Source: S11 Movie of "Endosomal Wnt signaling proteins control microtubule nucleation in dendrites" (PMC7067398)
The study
The authors image sensory neurons (dendritic arborization neurons, mainly the ddaE cell) in the body wall of living, whole-mounted third-instar Drosophila larvae. They ask how the sites where new microtubules start are positioned in dendrites, and test whether Wnt signalling proteins take part.

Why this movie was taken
It is one of a set pairing a marker of growing microtubule ends with different tagged proteins. The neuron expresses UAS-EB1-GFP (green), which binds growing microtubule plus ends and appears there as moving spots called comets, with a diffuse background, and UAS-arr-mScarlet (red, labelled arr-RFP), a tagged form of arrow, the fly LRP5/6 Wnt co-receptor. No injury or RNAi is mentioned for this movie. Single panel, Zeiss LSM800 confocal, one frame per second; the printed clock runs from 0 to 117 s. The first frame is almost black. Scale bar 2 µm. Any red or white arrows were added by the authors.

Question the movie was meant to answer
Where in the dendrite do new EB1 comets appear, and how do those places relate to the arr signal?

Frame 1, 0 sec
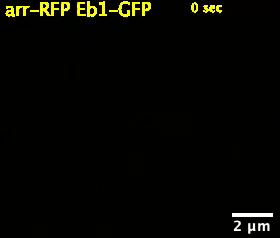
The system is a stretch of dendrite in a living sensory neuron, probably ddaE, spread beneath the larval body wall. Its shape and cargo transport depend on microtubules, and earlier work in fly da neurons shows that most mature dendritic microtubules point their plus ends toward the cell body. The neuron has no centrosome organizing this array, so γ-tubulin seeds new microtubules locally, with branch points known to be favoured sites. EB1-GFP binds the freshly added, GTP-rich tubulin at a growing plus end and falls off as that lattice matures, so a comet marks growth only while it lasts. Arrow, the LRP5/6 co-receptor, spans membranes. Its tagged form could sit on the plasma membrane or, after endocytosis, on endosomes, and overexpression may broaden where it goes.

The experiment asks whether comets first appear beside arrow-bearing structures. A new comet could be true nucleation, regrowth of an existing microtubule, or one entering the focal plane, so repeated starts at one place would be stronger evidence than a single start.

At 0 s neither EB1 nor arrow can be read and no dendrite is discernible. The near-black frame is uninformative about the neuron, and does not mean that its microtubules are inactive.

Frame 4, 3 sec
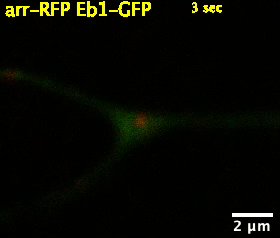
The dendrite is holding arrow in a discrete compartment at a branch point, the kind of site already known to favour microtubule nucleation. Three processes meet in a widened triangular junction, and a compact arrow spot roughly half a micrometre across lies inside it, near the mouth of the single process that is probably the parent dendrite. A second spot lies farther along one of the paired branches, with a fainter one in the other. Arrow that filled the plasma membrane evenly should outline the dendrite, so these spots fit endosomes or another vesicle cluster better, although no endosome marker is present to confirm it.

EB1-GFP is strongest in the junction but diffuse, probably because this thicker region holds more cytoplasm and therefore more unbound EB1. No distinct comet is resolved yet, so no growth start can be placed beside arrow. Both markers came up together within about two seconds, which reflects the image becoming visible, not new protein or recruitment.

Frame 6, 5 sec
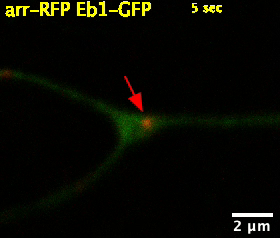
The branch point keeps its compact arrow compartment. Over two seconds this shifts by about 0.3 µm toward the mouth of the presumed parent process, while the spot in one paired branch moves slightly the other way and the faint one in the other branch barely moves. Unequal displacements argue against simple drift of the whole dendrite. They would suit small membrane carriers jostling or being tugged by motors, but a step this short could also come from the focus settling, since the processes sharpen too.

EB1-GFP overlaps the arrow spot at 5 s, but unbound EB1 in the surrounding cytoplasm would give the same overlap, and no comet has yet separated from the spot. The authors' arrow here most likely just picks out the arrow punctum, as it does for the tagged protein in the companion movies, and so is not evidence of a start. A growing plus end should next travel away from the spot. Faint unevenness of EB1 in the parent process, several micrometres away, is too weak to call a comet.

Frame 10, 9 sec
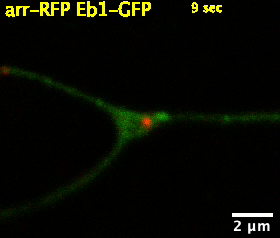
A microtubule is now growing out of the branch point beside the arrow compartment. An EB1 comet becomes distinct at 8 s on the parent side of the arrow spot, about 0.5 µm from its centre. It is brighter and about 0.75 µm away at 9 s, while arrow stays put, so the plus end advances roughly 0.2 µm in that second. No comet is seen crossing the junction beforehand, which supports growth starting at or close to arrow. The heading, into the presumed parent process, fits the known plus-end-toward-soma polarity.

Template-based nucleation, probably by γ-tubulin, would explain this, but so would regrowth of an existing microtubule, or a comet coming into focus, since the whole dendrite sharpens. One start cannot link arrow to the event causally.

Faint EB1 spots in the parent process and in one paired branch hold position, so they are not advancing plus ends as far as four seconds can show.

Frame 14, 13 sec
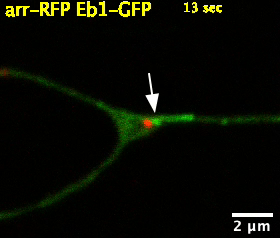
The branch point appears to start a second microtubule from the same place while the first is still growing. The first plus end keeps a fairly steady pace into the presumed parent process, advancing about 1.2 µm in 4 s (roughly 0.3 µm/s). Its continued travel confirms growth rather than a spot coming into focus. Arrow barely moves.

At 12 s, EB1 reappears against the parent side of the arrow compartment, and by 13 s it is a distinct spot about 0.45 µm from arrow's centre, where the authors point. Two starts beside one stationary compartment favour a persistent local source, perhaps anchored γ-tubulin, although regrowth from existing ends remains possible. The new spot has moved too little to show its heading.

EB1 also stretches into a streak reaching back from the first plus end. Slow maturation of the new lattice could leave such a long tail, or closely following plus ends could merge into it. The fainter EB1 spots elsewhere still do not travel.

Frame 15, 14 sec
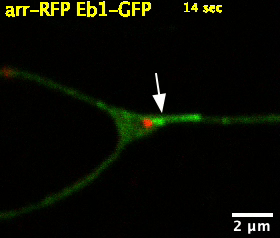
The second microtubule is now clearly growing, and it takes the same heading as the first, into the presumed parent process, which the previous note could not yet say. Its EB1 signal brightens and lengthens to about 0.6 µm. The front moves roughly 0.2 µm away from the arrow compartment while the rear still abuts it, and arrow itself does not shift. A cap of fresh tubulin lengthening from a fixed origin would look like this, with EB1 accumulating as binding sites are added; a comet merely coming into focus should brighten without advancing, though one second is a short test.

The first plus end advances about 0.35 µm, so it remains in steady growth. The second's slower front resembles the first comet's opening step, but flicker could account for the difference. Two starts about 4 s apart from nearly one place suggest a local source, perhaps tethered γ-tubulin, though regrowth from existing ends fits too. Their shared direction need not come from the source: in these neurons kinesin-2, linked to growing ends through Apc, steers microtubules at branch points toward the cell body (PMC5940173). Arrow's proximity still does not show that it recruits that source.

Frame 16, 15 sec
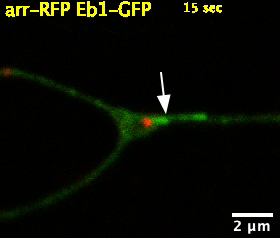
The second microtubule keeps growing into the presumed parent process and begins to separate from its origin. Its EB1 front advances another 0.15–0.2 µm, and the signal touching the arrow compartment at 14 s is now dimmer, so the brightest part of the cap has shifted away while arrow stays in place. This second forward step makes flicker or mere focusing less likely.

The first plus end gains about 0.3 µm, still outpacing the second. Two slow steps, together with the first comet's similar opening, hint that growth starts slowly here, perhaps as a young end establishes its tubulin cap, but the sample is small.

Behind the first plus end, the EB1 streak fades and leaves a more compact cap roughly 0.7 µm long. EB1 leaving maturing lattice would do this, so a long tail now looks somewhat more likely than closely following plus ends, although faint signal persists there.

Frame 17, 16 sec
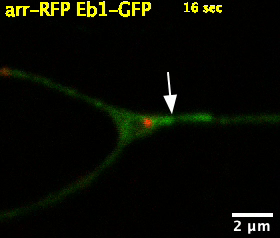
Both microtubules keep growing into the presumed parent process, and they now advance at about the same rate. The second plus end gains roughly 0.2–0.25 µm and the first about 0.2 µm, so their fronts stay about 1.8 µm apart. The previous suggestion of a slow start is therefore weaker: the second end has not clearly sped up, but the difference between the two has vanished, and one-second steps are too noisy to show a distinct early phase.

The arrow compartment holds its place as the second EB1 front reaches about 1.2 µm from its centre. Arrow therefore stays near the origin rather than riding on the growing end. A dimmer EB1 trail still links the second front to arrow, probably maturing lattice that retains some EB1, although a third start hidden there cannot be excluded. Both caps look dimmer, too briefly to imply stalling while the fronts still advance.

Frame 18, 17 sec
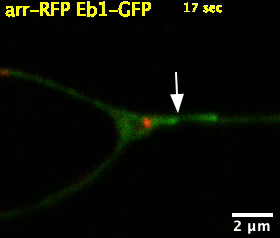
Both microtubules keep growing into the presumed parent process at matched rates. Each EB1 front gains about 0.25 µm, so they stay roughly 1.8 µm apart, and the second now lies about 1.5 µm from the centre of the arrow compartment, which does not follow. Equal speeds suggest that the two ends share similar growth conditions, such as the local tubulin supply, and that the second is past any slow opening phase, if there was one.

EB1 is now sharpest at the leading edge of both caps and fades rearward, so the dimming at 16 s was not the beginning of a stall. This asymmetry fits fresh tubulin being added in front while older lattice sheds EB1. The second microtubule's trail still reaches almost to arrow. At this pace that lattice is only about five seconds old, so slow maturation could explain it, although a new start close to arrow would look similar until it separated. No third comet is distinct yet.

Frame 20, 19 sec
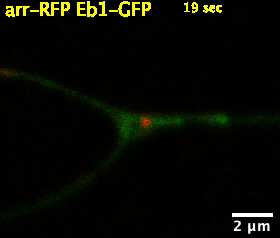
The two microtubules no longer grow in step: the first keeps growing into the presumed parent process while the second appears to slow. The first EB1 front gains about 0.5 µm in two seconds, but the second gains only about 0.2 µm, widening their separation to roughly 2.2 µm. The second plus end has probably not lost its GTP-tubulin cap. The whole dendrite dims and softens by 19 s, but its EB1 still stands out from the rest of the process nearly as strongly as at 17 s. A brief fall in tubulin addition would explain the slower advance, although blur makes such a small difference uncertain.

Close to arrow's parent side, an EB1 patch stands apart from the second front at 18 s, then merges into a more even streak by 19 s. This could be a third start, a stronger possibility than at 17 s, or lingering EB1 on older lattice; only a separately advancing front would distinguish them. Arrow remains within about 0.1 µm of its position.

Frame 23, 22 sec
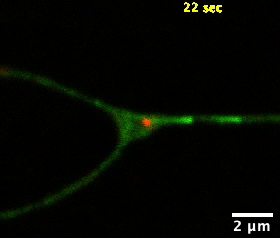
Both microtubules keep growing into the presumed parent process, but the second remains the slower. Over three seconds the first EB1 front gains about 0.7 µm and the second about 0.5 µm, so their separation widens to about 2.4 µm. Both fronts seem to take a short step while the image is blurred at 20 s and a longer one as it sharpens at 21 s, so the unevenness probably reflects focus, not growth. Each plus end may have its own rate, set by its cap or by associated proteins, even in shared cytoplasm, though the gap is small.

EB1 brightens at both tips by 21 s as the whole dendrite sharpens, which confirms that both ends still carry full caps.

The arrow compartment stays put while a dim EB1 streak still joins it to the second front. Lattice beside arrow should by now be about ten seconds old, so persistent EB1 there keeps a further start possible, but no third front has separated, and cytoplasm in the wider junction also contributes. A faint EB1 spot in one paired branch, near the junction, does not travel.

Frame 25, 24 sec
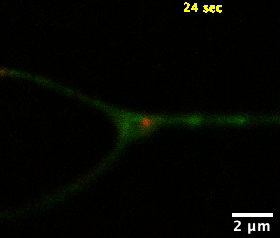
Both microtubules keep growing into the presumed parent process, but the second is no longer the slower. Over two seconds its EB1 front gains about 0.45 µm and the first about 0.3 µm, so their separation narrows to roughly 2.2 µm. The earlier idea that each end has its own lasting rate is therefore weaker: growth that varies from second to second, as expected when tubulin addition fluctuates at a plus end, fits better, although blur at 24 s limits the comparison.

The EB1 streak between arrow and the second front thins by 23 s while that tip remains distinct. EB1 leaving maturing lattice would explain this, and makes a hidden third start less likely because no new front emerges. The fainter, rounder caps at 24 s do not show failing growth, since arrow and the branches soften too.

Arrow stays at the branch point, now nearly 3 µm behind the second front, and no new comet is distinct beside it.

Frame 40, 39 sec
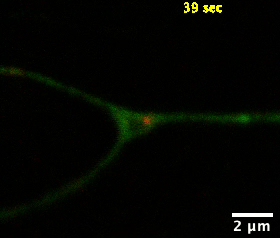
Both microtubules keep growing into the presumed parent process and both become slower, but not at the same moment. The first end, which advanced at about 0.3 µm/s when young, is creeping at only about 0.1 µm/s around 24–26 s, then recovers to nearly 0.2 µm/s before reaching the edge of view. The second meanwhile runs at over 0.2 µm/s until about 28 s, then settles near 0.13 µm/s. A general fall in tubulin supply should slow both together, so changes at each tip, or in the lattice and obstacles it meets, fit better. The second end still carries a compact cap about 4.7 µm from arrow after some 27 s, so this is sustained growth.

The arrow compartment is not rigidly fixed: it moves about 0.5 µm toward the parent process by 29 s, then snaps back by the same distance in about one second, at 32–33 s, while the junction stays still. A step this fast suits a motor-driven or elastically tethered membrane carrier. As arrow moves out, an EB1-poor pocket becomes visible behind it in the middle of the junction; it may be an organelle, and mitochondria are known to occupy most branch points in ddaE (PMC5940173). Arrow in one paired branch stretches and moves about 0.6 µm toward the junction, possibly by transport.

The EB1 streak beside arrow has faded and no third front separates, so the lingering signal was most likely maturing lattice. Any source here apparently acts intermittently.

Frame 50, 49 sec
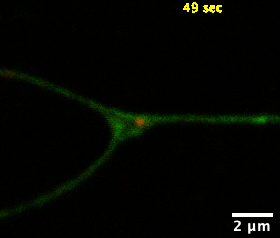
The second microtubule is still growing through the presumed parent process, at about the same reduced pace it reached after 28 s. Its EB1 cap advances at roughly 0.13 µm/s until 47 s, going from about 4.7 to 5.9 µm from arrow by 49 s. At 48–49 s the cap seems to slip back, but the junction and both clear arrow spots shift about 0.3–0.4 µm the same way, so tissue movement rather than shrinkage explains it. The compact cap persists some 37 s after the end appeared, which points to steady, slow tubulin addition without catastrophe. Obstruction in the narrow process, limited tubulin supply or the end's own state could set this pace, and with the first end out of view they cannot be compared.

Arrow holds its place in the junction once that shift is allowed for, and the spot in the paired branch shows no clear independent transport. No new comet separates from arrow. The source, if arrow marks one, has apparently been quiet for over 30 s, so arrow's presence alone does not keep growth starting.

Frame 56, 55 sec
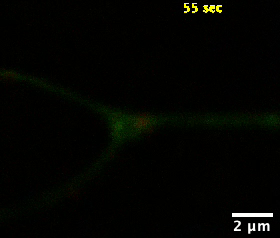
The second microtubule's growth through the presumed parent process seems to slow almost to a pause. Its EB1 cap gains about 0.2 µm by 50 s, then stays roughly 6 µm from arrow through 52 s, dimming somewhat while the junction is still fairly sharp. Slower tubulin addition would leave a smaller cap for EB1 to bind, although two seconds is too short to distinguish a pause from ordinary fluctuation. A diffuse EB1 patch about 6.4 µm from arrow at 55 s may be the same end still creeping forward, so catastrophe cannot be inferred.

From 53 s the dendrite leaves focus, probably because the living larva moves: EB1 and arrow fade and blur together, most strongly in one paired branch. This is not loss of microtubules or of arrow from its compartment, which keeps its place in the junction. No new comet separates from arrow through 52 s; after that, a weak start could be missed, so the apparent quiet of the source is no longer well tested.

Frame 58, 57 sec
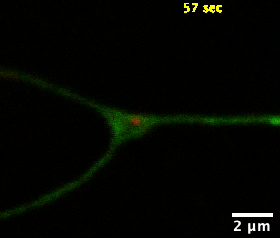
The second microtubule has apparently survived its near-pause: as the dendrite returns to focus at 57 s, its plus end carries a strong, compact EB1 cap at the edge of view in the presumed parent process. The cap matches the blurred patch at 55 s and lies beyond the roughly 6 µm position held until 52 s, so the end probably kept adding tubulin, and the earlier dimming did not lead to catastrophe.

A weaker, elongated EB1 patch in the same process, about 3.7 µm from arrow, is probably not a third growing end. It was already faintly present at about the same place at 51–53 s, before the blur, when a plus end at the speeds seen here would have gained 0.5–1 µm by now. EB1 held on some fixed structure, or a local widening of the cytoplasm, fits better.

Arrow sharpens about 0.3 µm farther from the parent mouth, while the junction barely shifts. Its carrier may have begun to move, or a different part of the cluster come into focus. No comet is distinct beside it.

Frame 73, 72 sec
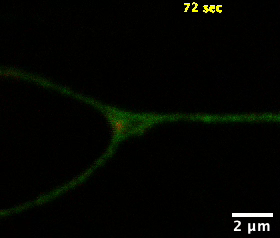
The arrow compartment turns mobile, roaming the branch point rather than keeping its place. It first runs about 1 µm in two seconds (57–59 s), from near the parent mouth toward the branch holding the other clear arrow spot, and lingers at that entrance at 62–63 s. By 67 s it is back inside the junction, and by 72 s it has shifted about 0.5 µm toward the second branch. The junction barely moves, and a run near 0.5 µm/s is faster than the microtubule growth seen here, so motors probably pull a membrane carrier back and forth along differently oriented microtubules. Any nucleator attached to it would not have a fixed address, so the stable anchor I suggested earlier now looks unlikely.

As arrow leaves the middle of the junction, the EB1-poor pocket there shows clearly from about 59 s. The second microtubule's cap leaves view by about 63 s.

The weak EB1 patch in the parent process persists, but shifts about 0.2–0.3 µm toward the branch point over these 15 s, against the direction in which both plus ends grew and at only about 0.02 µm/s. It is therefore not an ordinary comet. EB1 also brightens at the parent mouth at 66 s, but no front advances from there, so no new start is established.

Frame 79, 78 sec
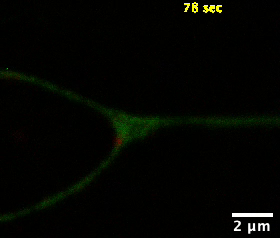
The arrow compartment keeps roaming the branch point and now sits at the mouth of the paired branch opposite the one carrying an arrow streak near the edge of view. It covers about 0.8 µm, mostly between 72 and 74 s, then mostly lingers there. The junction itself shifts only about 0.2 µm, so this is movement within the dendrite. A short run followed by lingering fits a membrane carrier pulled by motors and then held or caught between opposing pulls; it stops at the mouth and does not enter the branch.

No EB1 comet separates from arrow at its new position, although a weak start could be missed in the blur at 73–74 s.

The weak EB1 patch in the parent process is still in about the same place at 75–77 s, where a growing end should have moved by 0.5 µm or more. It remains a slow or static patch, though hard to resolve at 78 s.

The EB1-poor pocket inside the junction persists, sharp again at 75–77 s, although arrow has now moved well away from it. The gap is therefore not simply arrow's own compartment excluding EB1, and another organelle, such as a mitochondrion, is a likelier candidate.

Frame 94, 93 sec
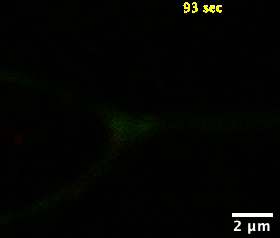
The arrow compartment first lingers at the mouth of the paired branch, then seems to slip back into the junction without a visible run into that branch. It keeps its position at 78–80 s and lies roughly 0.4 µm deeper in the junction by 88–90 s, against a slight junction shift in the opposite direction. A membrane carrier held loosely between opposing motors could do this, although blur makes the step uncertain.

The EB1-poor pocket returns sharply at 80 s, strengthening the idea of an organelle excluding cytoplasm. EB1 is brighter on the pocket's rim, about 1 µm from arrow, but cytoplasm squeezed around an organelle would look the same, and no advancing comet is traced from it.

The dendrite blurs from 83 s, partly recovers, and fades again by 93 s. A spot outside the neuron stays visible meanwhile, so focus probably shifted in depth. Microtubule starts could be missed, and the source's apparent quiet remains untested.

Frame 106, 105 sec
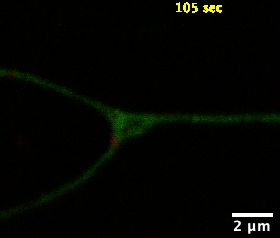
The arrow compartment settles at the mouth of the same paired branch, so its slip back into the junction was either brief or misread through blur. It is there at 97 s and again, sharply, at 104–105 s, staying within about 0.2–0.3 µm while the dendrite drifts in and out of focus. Its earlier roaming has given way to a hold, perhaps through tethering or balanced motors. Arrow signal is now much weaker than early in the movie, as it is in the paired branch too, so bleaching explains this better than loss of the receptor.

The EB1-poor pocket reappears at 105 s in the middle of the junction, which supports a lasting structure there. An organelle could exclude EB1, but the bright margins run into all three processes, so microtubules skirting the junction's edges, with weak EB1 on their lattice, could also leave this gap.

A small EB1 spot lies about 2 µm into the parent process at 104–105 s. It is probably the same weak patch seen there since the fifties, followed intermittently through the blur as it crept toward the branch point. That is opposite to both comets and far slower, so it is probably not a newly started end. No comet is distinct beside arrow in the sharp frames, and no advancing front appears farther along the parent process, although short-lived growth could be missed.

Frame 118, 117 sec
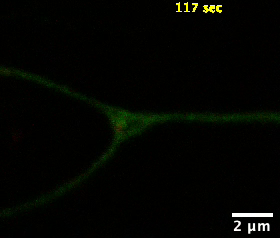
The arrow compartment leaves the branch mouth and creeps back into the junction. It is still at the mouth at 107 s, then moves in small steps to about 0.7 µm away by 117 s, while the junction shifts less than about 0.1 µm. Averaging under 0.1 µm/s, this suits a loosely tethered carrier or one under nearly balanced opposing motors better than a sustained motor run. Its path follows the side of the EB1-poor pocket facing the paired branches, and the pocket itself is again visible at 107 and 117 s.

The small EB1 patch about 2 µm into the parent process does not advance as a growing plus end would. It edges about 0.2 µm back toward the branch point, while the junction stays still, and now lies about 1 µm closer to the branch point than at 57 s. EB1 or cytoplasm held on a slowly sliding structure would do this; what carries it is unknown.

An EB1 patch touches arrow at 117 s, but this corner of the junction was already EB1-rich and no later frame tests for advance. The evidence linking growth to arrow therefore remains the two early starts, an association rather than proof of cause.

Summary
The dendrite has no centrosome organizing its microtubules, so it starts new ones locally, and EB1-GFP marks each plus end only while tubulin is being added. Arrow is concentrated in a compact spot at the branch point, which suits a vesicle or endosome cluster better than even plasma-membrane labelling; in other work on ddaE neurons, arrow spots at branch points sometimes coincide with the early-endosome marker Rab5 (PMC11703082). One EB1 comet separates from arrow's parent side at 8–9 s and a second from nearly the same place at 12–14 s. Both grow into the presumed parent process, the plus-end-toward-soma direction expected if that identification is right. The first advances at about 0.3 µm/s, creeps at 0.1 µm/s around 24–26 s and partly recovers; the second holds about 0.2 µm/s until 28 s, then about 0.13 µm/s. The first leaves view; the second nearly pauses around 50–52 s but still carries an EB1 cap farther along at 57 s. Arrow, which stayed close to the origin during the starts, makes a brief 0.5 µm excursion at 26–33 s, runs about 1 µm at 57–59 s, roams the junction, lingers at the mouth of the other paired branch, and creeps back by 117 s. No third advancing front is seen in the parent process, where sustained growth should stay in view for 20 s or more. Blur and bleaching could still hide short-lived or weak starts.

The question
The movie answers partly. Both traceable comets appear at the branch point, within about 0.5 µm of the arrow compartment (8–9 s and 12–14 s), and move away while arrow stays behind (15–24 s). Two starts at one site support a local source associated with arrow. Regrowth of existing microtubules remains possible, and two events in one dendrite cannot exclude coincidence, since most new plus ends in the main ddaE dendrite begin at branch points anyway (PMC11703082). Arrow alone does not predict growth: no start is resolved at arrow between 24 and 52 s, or at the arrow signal in the paired branch, and none is established after arrow moves. No γ-tubulin marker or arrow loss tests cause.

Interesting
1. The arrow compartment is near the parent mouth when both comets start and wanders later without a resolved start. Its position or tethering may gate nucleation, or the two may be unrelated. Confidence is high for the movement, low for the link. Tracking many compartments with Rab5 and γ-tubulin markers, then disturbing dynein or kinesin, would test it.

2. The two microtubules start about 4 s apart and share a heading, yet slow at different moments. The close timing could reflect a source that fires in bursts. The heading could come from an oriented source or from kinesin-2 steering at the branch point (PMC5940173), and the separate slowdowns point to conditions at each tip rather than one common limit. Confidence is high for the heading and the unequal timing, low for mechanism. Faster volume imaging of many starts, with γ-tubulin or kinesin-2 knockdown, would test it.

3. An EB1-poor pocket sits inside the junction from about 26 s and recurs whenever the focus is sharp, while arrow moves around it. It may be an organelle, perhaps a mitochondrion, since these occupy most ddaE branch points (PMC5940173), or a gap between microtubules skirting the margins. Confidence is moderate to high that it is real, low on identity. Mitochondrial, ER and tubulin markers, or electron microscopy, would distinguish these.

4. A weak EB1 patch in the parent process creeps toward the branch point at about 0.02 µm/s (51–117 s), opposite to both comets and roughly ten times slower. An earlier patch (5–16 s) lay on the same trend and may be the same structure, though the comets hide the gap between. It could be EB1 on a sliding structure or a swelling full of cytoplasm. Confidence is moderate for the movement, low on identity. A membrane marker and a cytoplasmic fill would tell.

